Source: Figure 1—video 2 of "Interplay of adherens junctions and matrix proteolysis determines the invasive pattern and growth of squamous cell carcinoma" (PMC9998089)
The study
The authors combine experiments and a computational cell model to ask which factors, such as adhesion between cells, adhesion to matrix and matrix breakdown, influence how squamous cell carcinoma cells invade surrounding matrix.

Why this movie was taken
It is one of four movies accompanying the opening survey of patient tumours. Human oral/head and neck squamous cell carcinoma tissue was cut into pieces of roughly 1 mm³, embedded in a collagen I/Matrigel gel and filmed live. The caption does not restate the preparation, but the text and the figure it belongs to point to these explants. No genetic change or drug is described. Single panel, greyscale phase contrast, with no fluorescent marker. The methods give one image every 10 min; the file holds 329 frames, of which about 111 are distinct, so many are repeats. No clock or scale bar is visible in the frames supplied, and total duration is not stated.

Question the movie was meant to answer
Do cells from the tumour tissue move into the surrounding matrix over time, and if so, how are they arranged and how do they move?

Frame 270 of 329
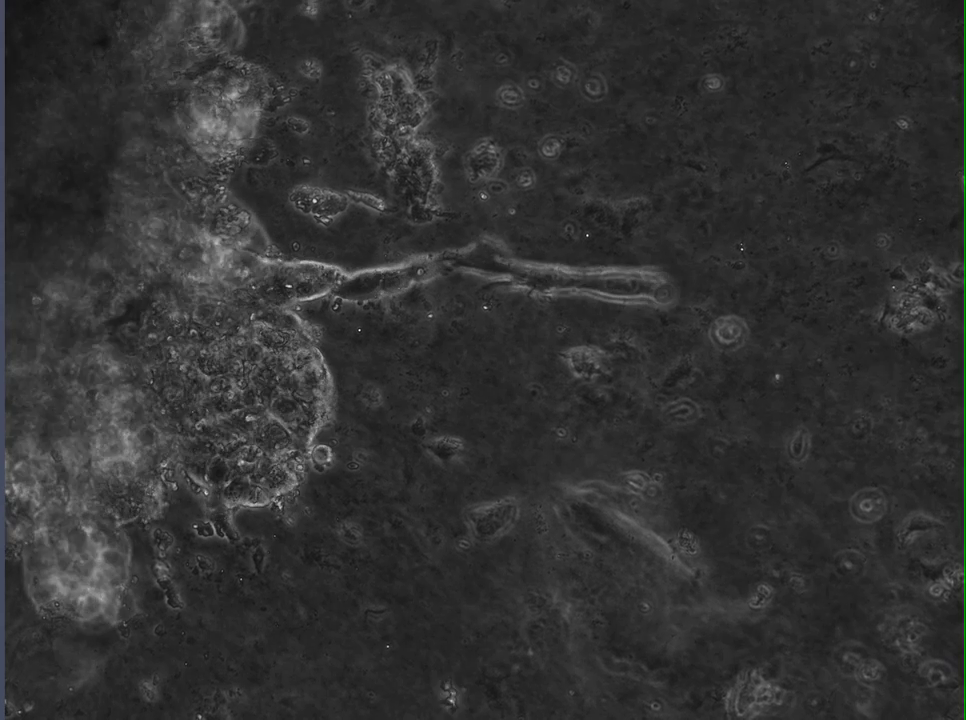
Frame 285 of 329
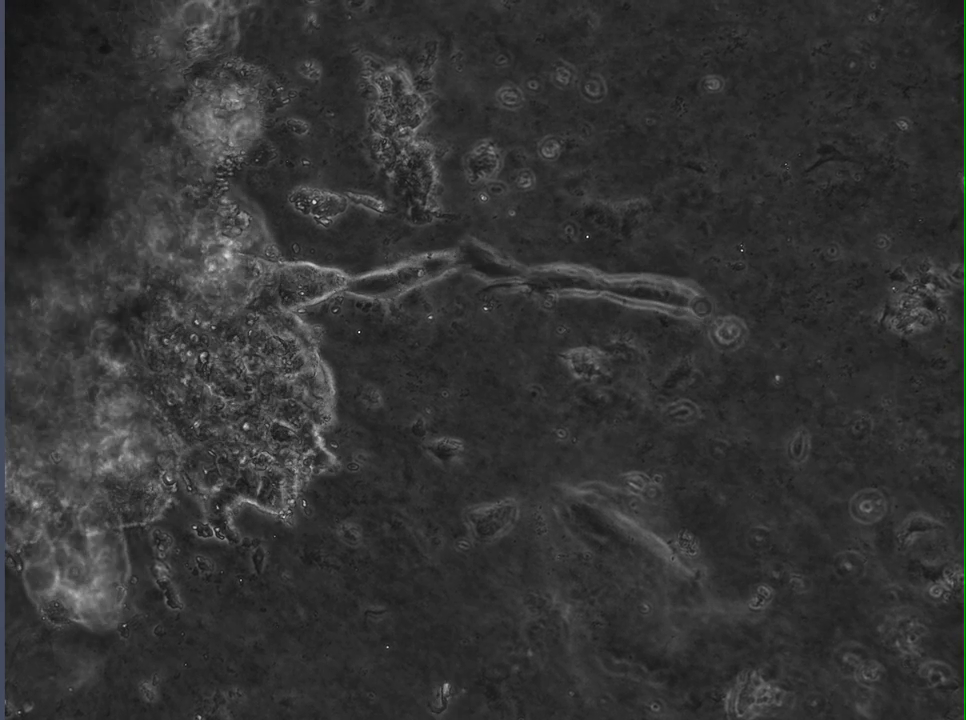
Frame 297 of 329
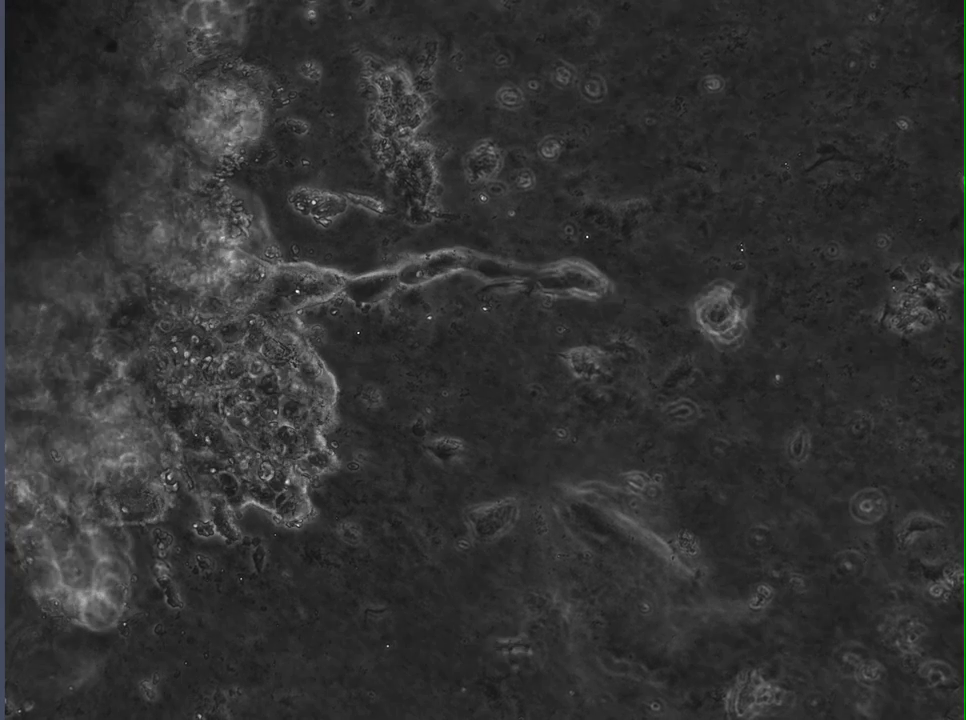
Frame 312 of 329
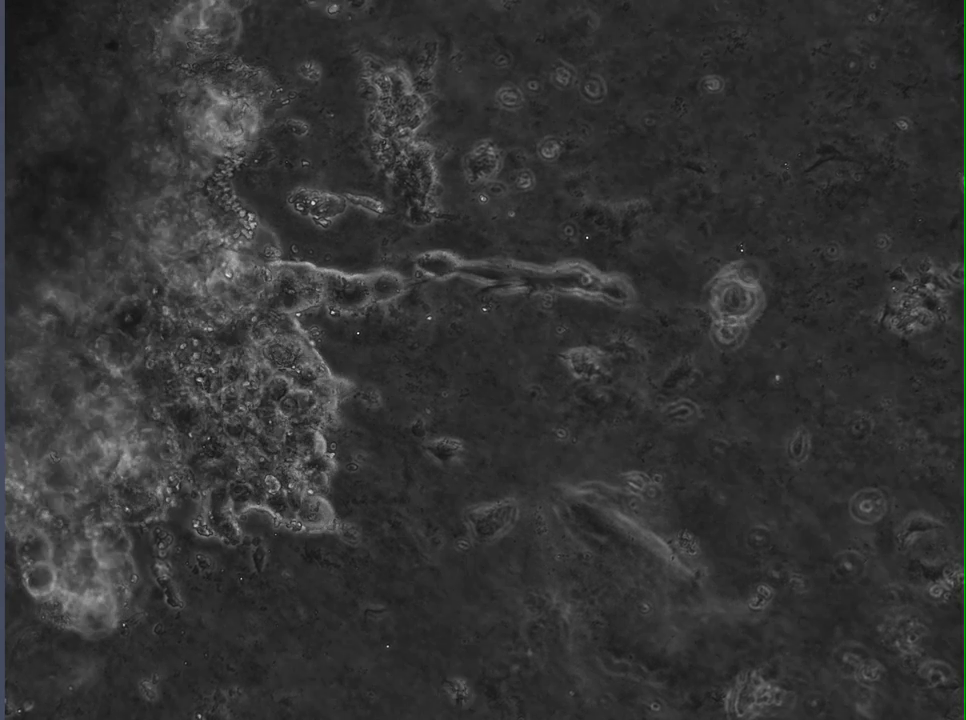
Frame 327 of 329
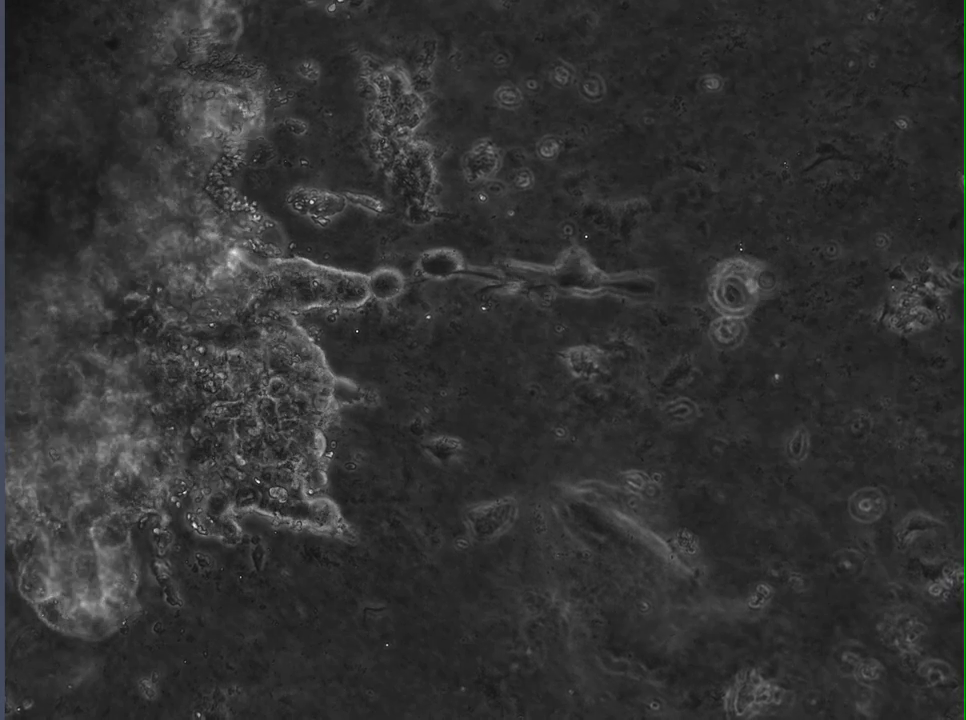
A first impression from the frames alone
The column turns into beads after losing its front, like pearling of a liquid thread. Seen: within roughly the last five hours on the assumed clock, the connected shaft near the base becomes rounded beads joined by thin links, then separated by clear gel with a fine thread. The beads stay in place. Before the break the shaft was wavy but continuous. Established: cylinders under surface tension or cortical tension can break into beads when axial tension or adhesion falls. Inference: front traction may have kept the column cylindrical, so losing the leader converts one invading cord into separate clusters. That would be a mechanical route from strand invasion to cluster dissemination. Individual cell rounding before death or division could look the same.

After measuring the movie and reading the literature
Single-file tumour strand comes apart cell by cell
In the one thin human tumour strand filmed, after its front broke off three bodies of roughly cell size near the base rounded up and one gap opened between two of them within about 100 minutes, which looks more like neighbouring cells rounding and parting than a liquid thread breaking into drops.

What cannot be tested comes first. This is one strand and one break, without nuclear or membrane labels. Whether each bead is one cell, and whether losing the front caused the beading, are inferences.

The beads are real. The strand grows from a tumour explant for about 16 hours, then its front breaks away between frames 294 and 297. Three bodies near the base become round or oval, and one of the two gaps between them falls almost to gel brightness, leaving a thin thread. Across 33 distinct images before the break, shaft width variation is 0.07-0.29; in the last six it is 0.30-0.36, and no earlier image reaches that range, although shifted trace lines do so in three. So the first reader's timing holds. The clock does not: the figure's 960-minute panel matches frame ~288, making this about 100 minutes rather than five hours.

The picture of a smooth liquid column does not hold well. A constriction at x~345 existed by frame 252-264 and was 11-13 px wide before the front was lost. The beads do not all stay put: the first slides back into the base, the second falls back, the third stays. The trailing strand barely recoils and then advances 28 px again. Bead spacing is 3.2 to 4.7 radii, below the 6.3 at which a free liquid cylinder breaks. Two spacings make this a weak test, and one result goes the other way: the distal part also grows less even at the end, up to 0.28.

The plainest reading is that cells in a single-file chain lose their stretched shape and partly separate at existing boundaries. Bead radii of 15-17 px fall within a rough range for isolated round cells in video 1, and there a round cell can be seen joined to an elongated one by a thin thread with no front lost. Against one cell per bead, the figure scale bar gives about 42 um across the halo, large for a single cell, so pairs remain possible. Division and death are less likely, since none of the three divides or fragments, but the movie ends soon after.

No other movie has a thin strand losing its front. The paper does not report the break or beads; Figure 1c stops just before. Rupture of invading strands with single-cell release is already described (PMC12410839). What is left is a single, unreported late event in patient tissue.

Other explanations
1. Liquid-thread (Plateau-Rayleigh) pearling, about 10%. For: rounded bodies, thin thread, mean width kept, late rise in unevenness; the distal part also becomes less even, CV 0.11-0.14 in most images to 0.27-0.28 at 324-327, which goes against a purely local cell event. Against: a free liquid cylinder is unstable only above 2 pi R (established); spacing starts at ~37 px (mean of two) and ends at ~39 and ~54 px, which with R ~11.5 px is 3.2, 3.4 and 4.7 R. R would have to be under ~6 px for the start to qualify. Boundaries pre-exist. Weak test: two spacings, halo-based R, and an embedded active tissue is not a free liquid.
2. Mitotic rounding, about 8%. Against: 3 of 3 round in the same ~100 min and 0 of 3 divide; the film ends before B could be followed long.
3. Early death, about 6%. No blebbing or fragmentation in 3 of 3; the film ends too soon to exclude it.
4. Focus or compression artefact, about 1%. Nearby static debris stays sharp and fixed.
Contributing causes within the main explanation, not separable here: (a) release of axial pull, for: timing; against: little recoil, earlier neck; (b) the renewed forward pull of the distal piece plus fall-back of the base opening the B-C gap, for: tip +28 px, A -17 px; against: C hardly moves.

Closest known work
PMC12410839 (opened, passages), the nearest: cells rupturing from a collectively invading strand in microchannels, mostly single cells, with a phase-field model. Same: strand rupture and single-cell release. Different: channels and simulation; rounding of the strand left behind is not described in the passages read. What is left as new: one unlabelled example in patient tissue in gel where, behind the break, followers round and a second gap opens.
PMC6414652 (opened, passages): single cells in fibrous matrix, adhesion failure and recoil; no strand.
PMC9998089 (source, opened).
PMC9184589 and PMC13568528 (not opened; search openings only): cluster detachment, and a model of clusters, fingers and singles.
Searches for pearling of tumour strands returned no tissue precedent; that is limited to these words and titles/abstracts.

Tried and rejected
Spacing against radius as a test of pearling: below the liquid-cylinder threshold, weak with two spacings. Width variation over 33 images before the break, run as the missing timing control: supports a change after the break, and so speaks for the first reader's timing. Kymograph in a check used the wrong y range; replaced in a check. Automatic tip positions before the break and automatic B position dropped. Ring fitting in video 1 includes some false fits, rough size check only. Early shortening of the strand (frames 3-30) gave a club-shaped end, not beads; n = 1, strand then much shorter, only a loose comparison.

